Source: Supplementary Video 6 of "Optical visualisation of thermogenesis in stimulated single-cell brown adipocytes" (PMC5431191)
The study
The authors test a temperature-sensitive fluorescent dye, ERthermAC, for following heat production in single cultured mouse and human brown adipocytes, and compare it with other readouts, including mitochondrial membrane potential.

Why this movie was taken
It is the membrane-potential readout in human cells. Brown adipocytes were differentiated from immortalised preadipocytes from human neck fat and loaded with JC-1; ERthermAC is not in these cells. JC-1 is red where it forms aggregates in polarised mitochondria and green where it is present as monomers, as when mitochondria are depolarised. Forskolin (10 µM), which activates adenylate cyclase directly and raises cAMP, is stated to be added 5 min after imaging begins; the addition is not marked in the first and last frames. Single panel, confocal, red and green overlaid, one image per minute; the printed clock (h:min:s) runs from 00:00:00 to 01:59:00. No scale bar is visible in those frames.

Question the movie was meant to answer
Does the JC-1 signal in human brown adipocytes change after forskolin, and if so, in which cells, when and how?

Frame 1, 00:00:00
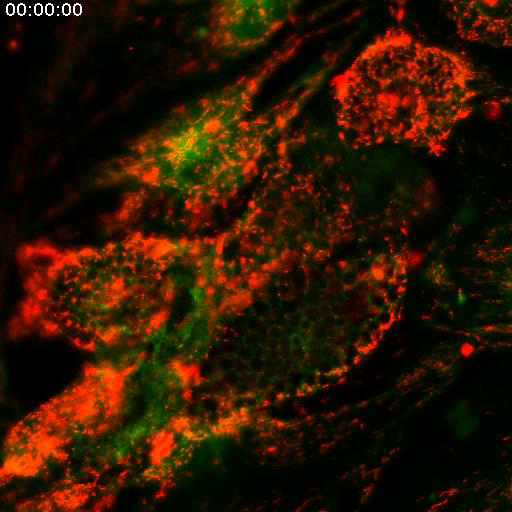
These are human neck-fat brown adipocytes, differentiated in culture and still unstimulated. Each rounded, mature cell packs mitochondria around many lipid droplets, which appear here as dark, unstained holes in the JC-1 pattern. In the large central cell, droplets probably fill most of the imaged plane, confining the aggregate-rich mitochondria to a beaded rim. The slender cells with thread-like mitochondria around them are probably less differentiated.

Respiration pumps protons out of the mitochondrial matrix, and the resulting voltage draws in cationic JC-1 until it aggregates. In brown adipocytes generally, cAMP activates PKA, lipolysis frees fatty acids, and these activate UCP1, which lets protons leak back so that fuel oxidation yields heat instead of ATP. Forskolin will enter this pathway at adenylate cyclase, bypassing the adrenergic receptor; loss of aggregates with a gain of monomer would suggest depolarisation, though not UCP1 specifically.

At baseline most cells hold a substantial membrane potential, since aggregate signal dominates their mitochondria. The population is uneven, however: one rounded adipocyte is almost purely aggregate, while a neighbouring spread cell mixes both forms and diffuse monomer fills the area between the clustered cells. That could reflect lower potential, but also dye loading or focal depth, so each cell is best compared with itself over time.

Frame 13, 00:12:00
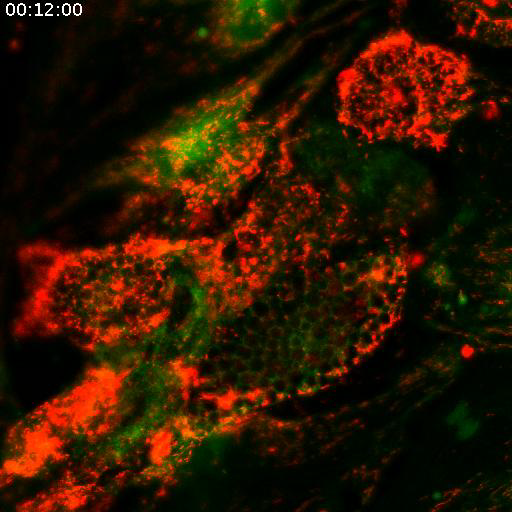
About seven minutes after the stated forskolin addition, most of these adipocytes still hold their mitochondrial potential. The rounded cell stays almost purely aggregate, and the large central cell keeps its beaded, aggregate-rich rim. cAMP and lipolysis generally rise within minutes in brown adipocytes, so early signalling may already be under way. Faster respiration could offset a modest proton leak, or UCP1 may not yet be active enough to lower the voltage.

The spread cell is the only candidate exception, and a weak one. Its centre loses about a sixth of its aggregate signal between 8 and 12 min, but monomer there does not rise, so one form is not visibly being exchanged for the other. Its long process flickers between aggregate-bright (8 and 10 min) and dim (9 and 12 min), faster than a settled voltage change; mitochondria moving in or out of the imaged plane would explain both.

The slender, flat cells lose the crispness of their thread-like mitochondria while droplet outlines in the large central cell sharpen into a honeycomb. Opposite changes in flat and tall cells suggest that the focal plane has risen, so the sharper droplets are not evidence of lipolysis and the fainter threads are not evidence of depolarisation.

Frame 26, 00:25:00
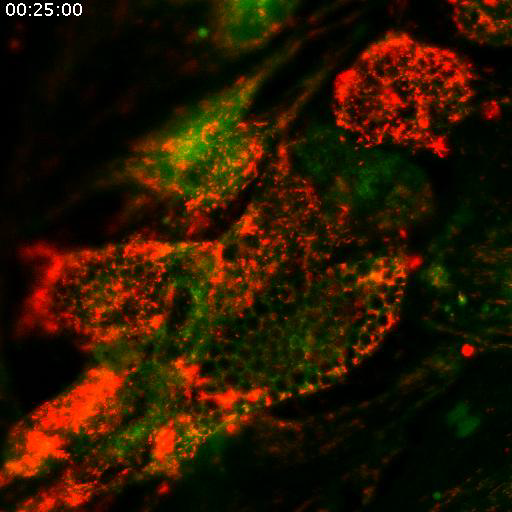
Twenty minutes after the stated forskolin addition, these adipocytes still show no shared collapse of mitochondrial potential. The rounded cell remains almost purely aggregate, and the large central cell keeps aggregate-bearing mitochondria wrapped around the droplets at its rim. If UCP1 is already leaking protons, respiration fed by freed fatty acids may be keeping pace; a weak or slow response would look the same. JC-1 reports voltage, not proton flux or heat.

The large central cell does gain a little monomer between its droplets, roughly a quarter more than at 12 min, with no loss of rim aggregates. That could be the first sign of a slow leak, but the honeycomb is also still coming into focus while the slender cells around it keep blurring.

The spread cell mainly redistributes its mitochondria. A clump of aggregates returns to its centre at about 15-18 min and then fades, leaving short threads at 25 min. Its aggregate signal ends slightly lower without a matching monomer gain, which fits movement or focus better than depolarisation.

The adipocyte beside it keeps its aggregates within a few percent, although diffuse monomer in the neighbouring, aggregate-poor cell is slightly stronger. The droplets show no clear shrinkage.

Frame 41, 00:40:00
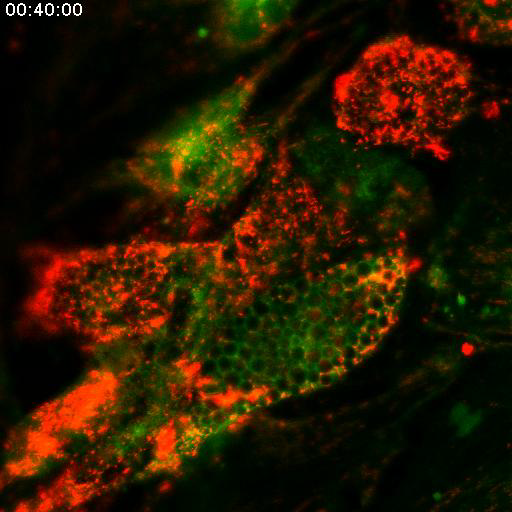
The large central adipocyte now gives the first sustained candidate response to forskolin. JC-1 monomer in the thin cytoplasm between its droplets has been creeping up, quickens from about 25 min, and is roughly 60% stronger by 40 min; its rim changes from mostly aggregate to a mixture because monomer is added there. Aggregates at the rim are not lost. Full exchange of aggregate for monomer would show depolarisation, so this is at most a partial one: proton leak through fatty-acid-activated UCP1 may be letting some dye out of mitochondria that still hold much of their voltage. Continued dye uptake or the sharpening focus on this cell could add monomer too.

The response is not shared: the rounded adipocyte keeps its strong aggregate signal with no monomer gain, so it either holds its voltage or responds more slowly. The spread cell drifts slightly, losing roughly a tenth of its aggregates as monomer rises a little.

In the adipocyte above the honeycomb, aggregates remain bright. Its mitochondria look more dot-like by 40 min. In mouse brown adipocytes, noradrenaline acting through PKA and Drp1 fragments mitochondria and promotes uncoupling, even in cells that do not depolarise (PMC3983686); that may be starting here, but tilt or focus could also shorten the threads.

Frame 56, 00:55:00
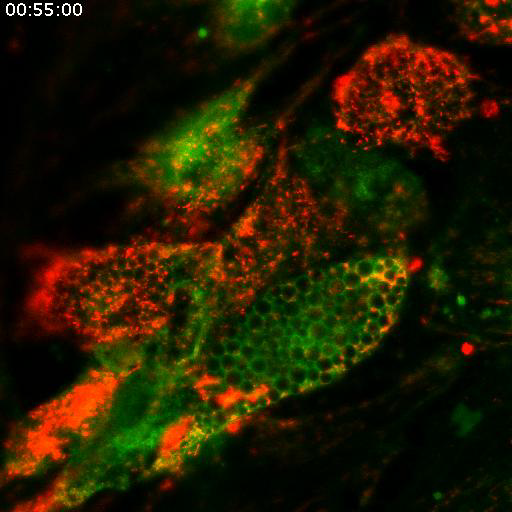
One cell now loses mitochondrial potential abruptly. The elongated cell wedged between the large central adipocyte and its very aggregate-bright neighbour keeps scattered aggregates until about 45 min. By 48 min they are disappearing, and by 50 min strong diffuse monomer fills its cytoplasm around a darker oval, probably the nucleus. Reciprocal loss and gain in the same cell, while adjacent cells stay sharp, suggests depolarisation with dye released from mitochondria, better than focus does. The monomer signal persists to 55 min, so the voltage has not visibly recovered. About 43 min after the stated forskolin addition, uncoupling through UCP1 may have outrun respiration; permeability transition or cell injury could produce the same switch.

The large adipocyte responds differently: monomer between its droplets strengthens gradually and its rim stays mixed, supporting slow, partial depolarisation. The rounded adipocyte and the aggregate-bright neighbour retain their aggregates. The response is therefore cell by cell, differing in onset and speed, although all should receive the same drug.

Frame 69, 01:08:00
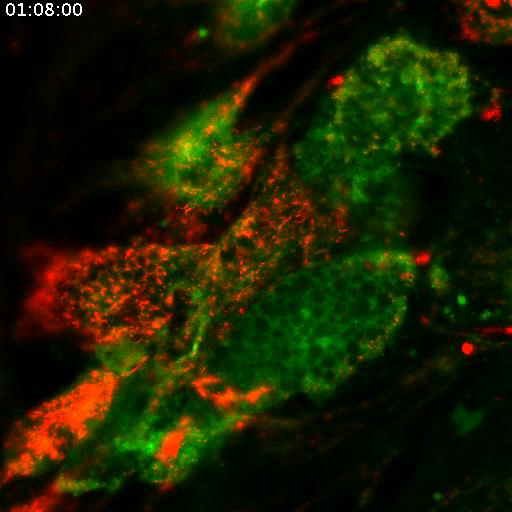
The rounded adipocyte, which had held its mitochondrial voltage for almost an hour, now depolarises. Aggregates begin to fall at 55-57 min on the side farthest from the spread cell, where half are lost by about 57 min; the opposite side follows at about 62 min. Monomer rises throughout, and by 66-68 min only scattered aggregate specks remain. Its earlier stability was therefore delay, not resistance. Loss sweeping across one cell in about five minutes suggests that mitochondria influence one another, perhaps through calcium or reactive oxygen, or meet a gradient of fatty acids. At 64 min monomer outlines a dark oval, probably the nucleus, which shrinks to a small ring by 68 min as the droplet outlines around it fade.

The large central adipocyte moves from slow change to near-complete loss: its rim aggregates fall from about 53 min and are halved by 59-60 min. Its crisp droplet outlines smear between 58 and 62 min, just as the voltage goes. Released dye, swelling or flattening of the cell could each do this; droplet loss cannot be inferred.

Two cells crossing about 50-55 min after the stated forskolin addition suggests a threshold, perhaps where UCP1 leak exceeds respiratory capacity, but the abrupt reshaping also fits permeability transition or injury. The droplet-filled adipocyte, the slim cell between it and the honeycomb, the adipocyte above and the aggregate-bright neighbour remain polarised.

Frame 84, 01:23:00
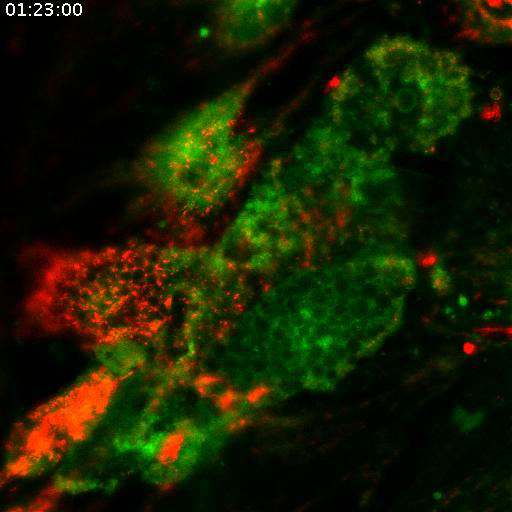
The adipocyte above the honeycomb now loses mitochondrial potential, becoming the fourth cell to switch. Its thread-like aggregates dim from 69 min, monomer spreads from the margin facing the spread cell by 73 min, and monomer dominates by 76-79 min, about 70 min after the stated forskolin addition. The remaining aggregate patches look blurred and coarse, so they could be resistant mitochondria or belong to a cell above or below. Loss over several minutes, starting at one margin, fits leak overtaking respiration mitochondrion by mitochondrion, probably through UCP1, but permeability transition remains possible.

The cells that switched earlier do not repolarise. The honeycomb cell loses most of its last rim aggregates. In the rounded adipocyte monomer fades, dark areas open up, and the ring left at the site of its probable nucleus stands out more sharply. A shrunken nucleus, a droplet or a vacuole could look like this; the first would point to injury, which becomes harder to exclude.

The spread cell's aggregates become more dot-like, consistent with fragmentation, and have fallen to roughly half their early level while its monomer rises, so it too has probably lost some potential, gradually and without a switch. The droplet-filled adipocyte and the aggregate-bright neighbour still hold theirs, so adjacency alone does not set the timing.

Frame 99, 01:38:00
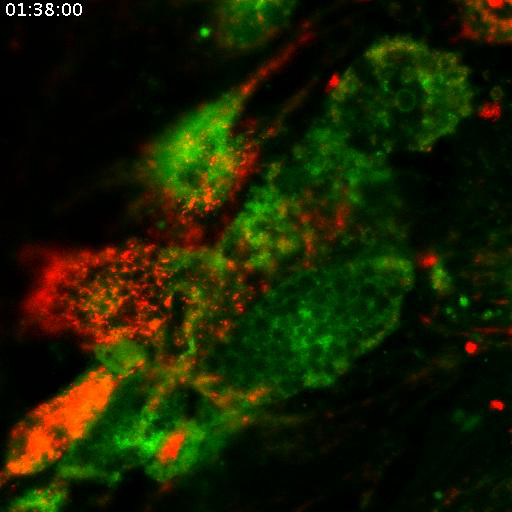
A fifth cell, at the lower edge beside the aggregate-bright neighbour, now loses mitochondrial potential. It still carries aggregates at 86-88 min, but by 93 min monomer dominates, and at 98 min only patches of mixed signal remain. This switch, over roughly five minutes, comes about 85 min after the stated forskolin addition, so the spread in timing is still widening. Cells probably differ in UCP1 content, fatty-acid supply or respiratory reserve, although delayed injury would also produce staggered collapse.

The earlier responders stay monomer-rich, and aggregate clumps along the honeycomb cell's lower margin fade further. Sustained UCP1 leak could hold the voltage down this long, but so could an open permeability pore; JC-1 alone cannot separate them.

The droplet-filled adipocyte and aggregate-bright neighbour remain polarised. The spread cell's dot-like aggregates shift and persist amid strong monomer, suggesting that it retains some polarised mitochondria rather than heading steadily toward collapse.

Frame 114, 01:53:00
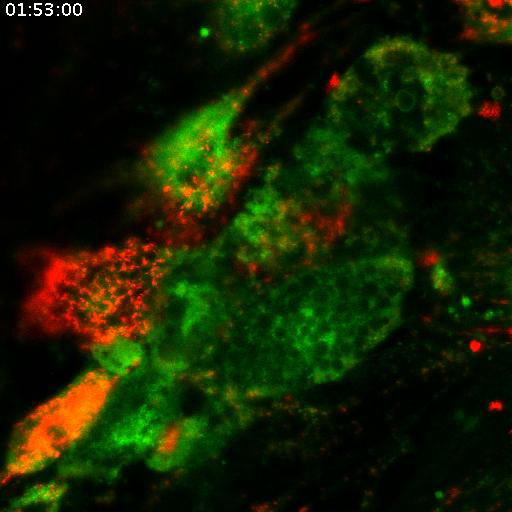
A sixth cell now loses mitochondrial potential: the one wedged between the droplet-filled adipocyte and the honeycomb cell. It keeps scattered aggregates until about 106 min; they thin by 108 min, and by 110 min diffuse monomer has replaced most of them, roughly 105 min after the stated forskolin addition. Aggregates in the strand running down from it disappear together with those in the body, suggesting one cell and its process. Its dark slit also widens and then fills in, so the cell is reshaping as it depolarises, which keeps permeability transition or injury open beside UCP1 leak.

The switch stops abruptly at the droplet-filled adipocyte, whose aggregates persist as a dense network. This border suggests that collapse is coordinated within a cell but not passed to its neighbour.

The aggregate-bright neighbour gains monomer steadily through this interval, about a quarter more at 113 than at 98 min, while staying aggregate-dominated; slow, partial depolarisation is possible. The small rounded body between it and the droplet-filled adipocyte also becomes more monomer-rich, without a clear switch. None of the earlier responders visibly repolarises.

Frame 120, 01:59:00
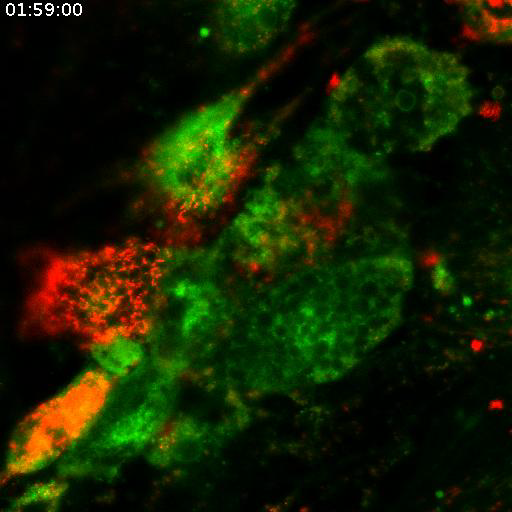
No further adipocyte undergoes a whole-cell switch, and none of the six that lost mitochondrial potential visibly recovers by the end. The droplet-filled adipocyte keeps its aggregate network almost two hours after the stated forskolin addition, slightly brighter than at 113 min, so this cell can still hold a voltage and uniform bleaching of aggregates cannot explain the losses elsewhere. The aggregate-bright neighbour continues to gain monomer, by about another tenth, with no visible aggregate loss. Slow, partial depolarisation remains possible, since its aggregates are bright enough to hide a modest fall.

The clearest change is local. Beside the elongated cell that switched first, a compact aggregate patch shrinks from 113 min and breaks into specks by 117-119 min, amid monomer. These may be the last polarised mitochondria there giving way, or moving out of focus. The spread cell's centre stays monomer-rich, while short threads persist at its lower margin.

Overall, JC-1 shows delayed, staggered and lasting depolarisation. Forskolin-driven UCP1 leak could explain it, but without an unstimulated control here, light damage from repeated imaging or permeability transition remains possible.

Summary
In brown adipocytes generally, cAMP acts through PKA to drive lipolysis, and the freed fatty acids activate UCP1. Protons then leak back into the matrix, turning fuel oxidation into heat. Voltage falls only if leak outruns proton pumping, and JC-1 reports that balance, not heat.

At the start most of these cells held strong potential. No shared fall followed forskolin, stated at 5 min; the focal plane probably rose during the first 20 min, blurring flat cells and sharpening the honeycomb. The honeycomb adipocyte gained monomer gradually, faster from about 25 min, but lost its rim aggregates only from 53 min, as the rounded adipocyte switched (55-66 min). An elongated cell had switched at 47-50 min. Others followed at 69-79 min, 88-95 min and 106-110 min. None of the six visibly recovered by 119 min. The spread cell lost roughly half its aggregates by 80 min without a switch. The droplet-filled adipocyte kept a bright aggregate network. The aggregate-bright neighbour stayed aggregate-rich while its monomer about doubled, so slow partial depolarisation is possible.

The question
Yes, JC-1 changes after forskolin: six cells exchange aggregates for monomer, indicating mitochondrial depolarisation. Clear switches begin about 42 to 102 min after the stated addition and take minutes each; only the honeycomb cell shows an earlier, monomer-only drift. At least two adipocytes remain aggregate-rich.

The movie answers which cells, when and how clearly, but cause only partly. It has no unstimulated control, UCP1 test or marked addition, so light damage, permeability transition or injury remain possible. The paper's isoproterenol movie of mouse cells also shows cell-by-cell switching, mostly sooner, and its forskolin movie of human cells with ERthermAC shows late, staggered dimming; both are stimulated, so neither is a control. Compare 25 min (still polarised) with 68 min (three cells switched), 98 min (five) and 119 min (six).

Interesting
First, depolarisation is nearly all-or-none within a cell and stops at its border, best seen at 119 min beside the droplet-filled adipocyte; in the rounded cell it sweeps from one side to the other in about five minutes. In mouse brown adipocytes, some cells depolarise to noradrenaline and others do not, and blocking lipolysis reduces the number that do (PMC3983686). I am fairly sure of the pattern but not the cause. Image TMRM with vehicle and equal light, with UCP1 knockdown, orlistat or cyclosporin A, then stain UCP1 in the same cells.

Second, cells reshape as they switch. Honeycomb droplet outlines smear at 58-62 min, and in the rounded adipocyte a dark oval, probably the nucleus, seen at 64 min becomes a ring by 68 min that persists to 119 min. This could be injury, flattening or droplet remodelling. The change is clear; its meaning is uncertain. Lipid, nuclear and viability dyes would distinguish these.

Third, a compact aggregate patch outlasts the surrounding switch until about 111-119 min. It could be a resistant mitochondrial subset or part of another cell; my confidence is low. Z-stacks with a membrane marker and a potential-independent mitochondrial label would tell.

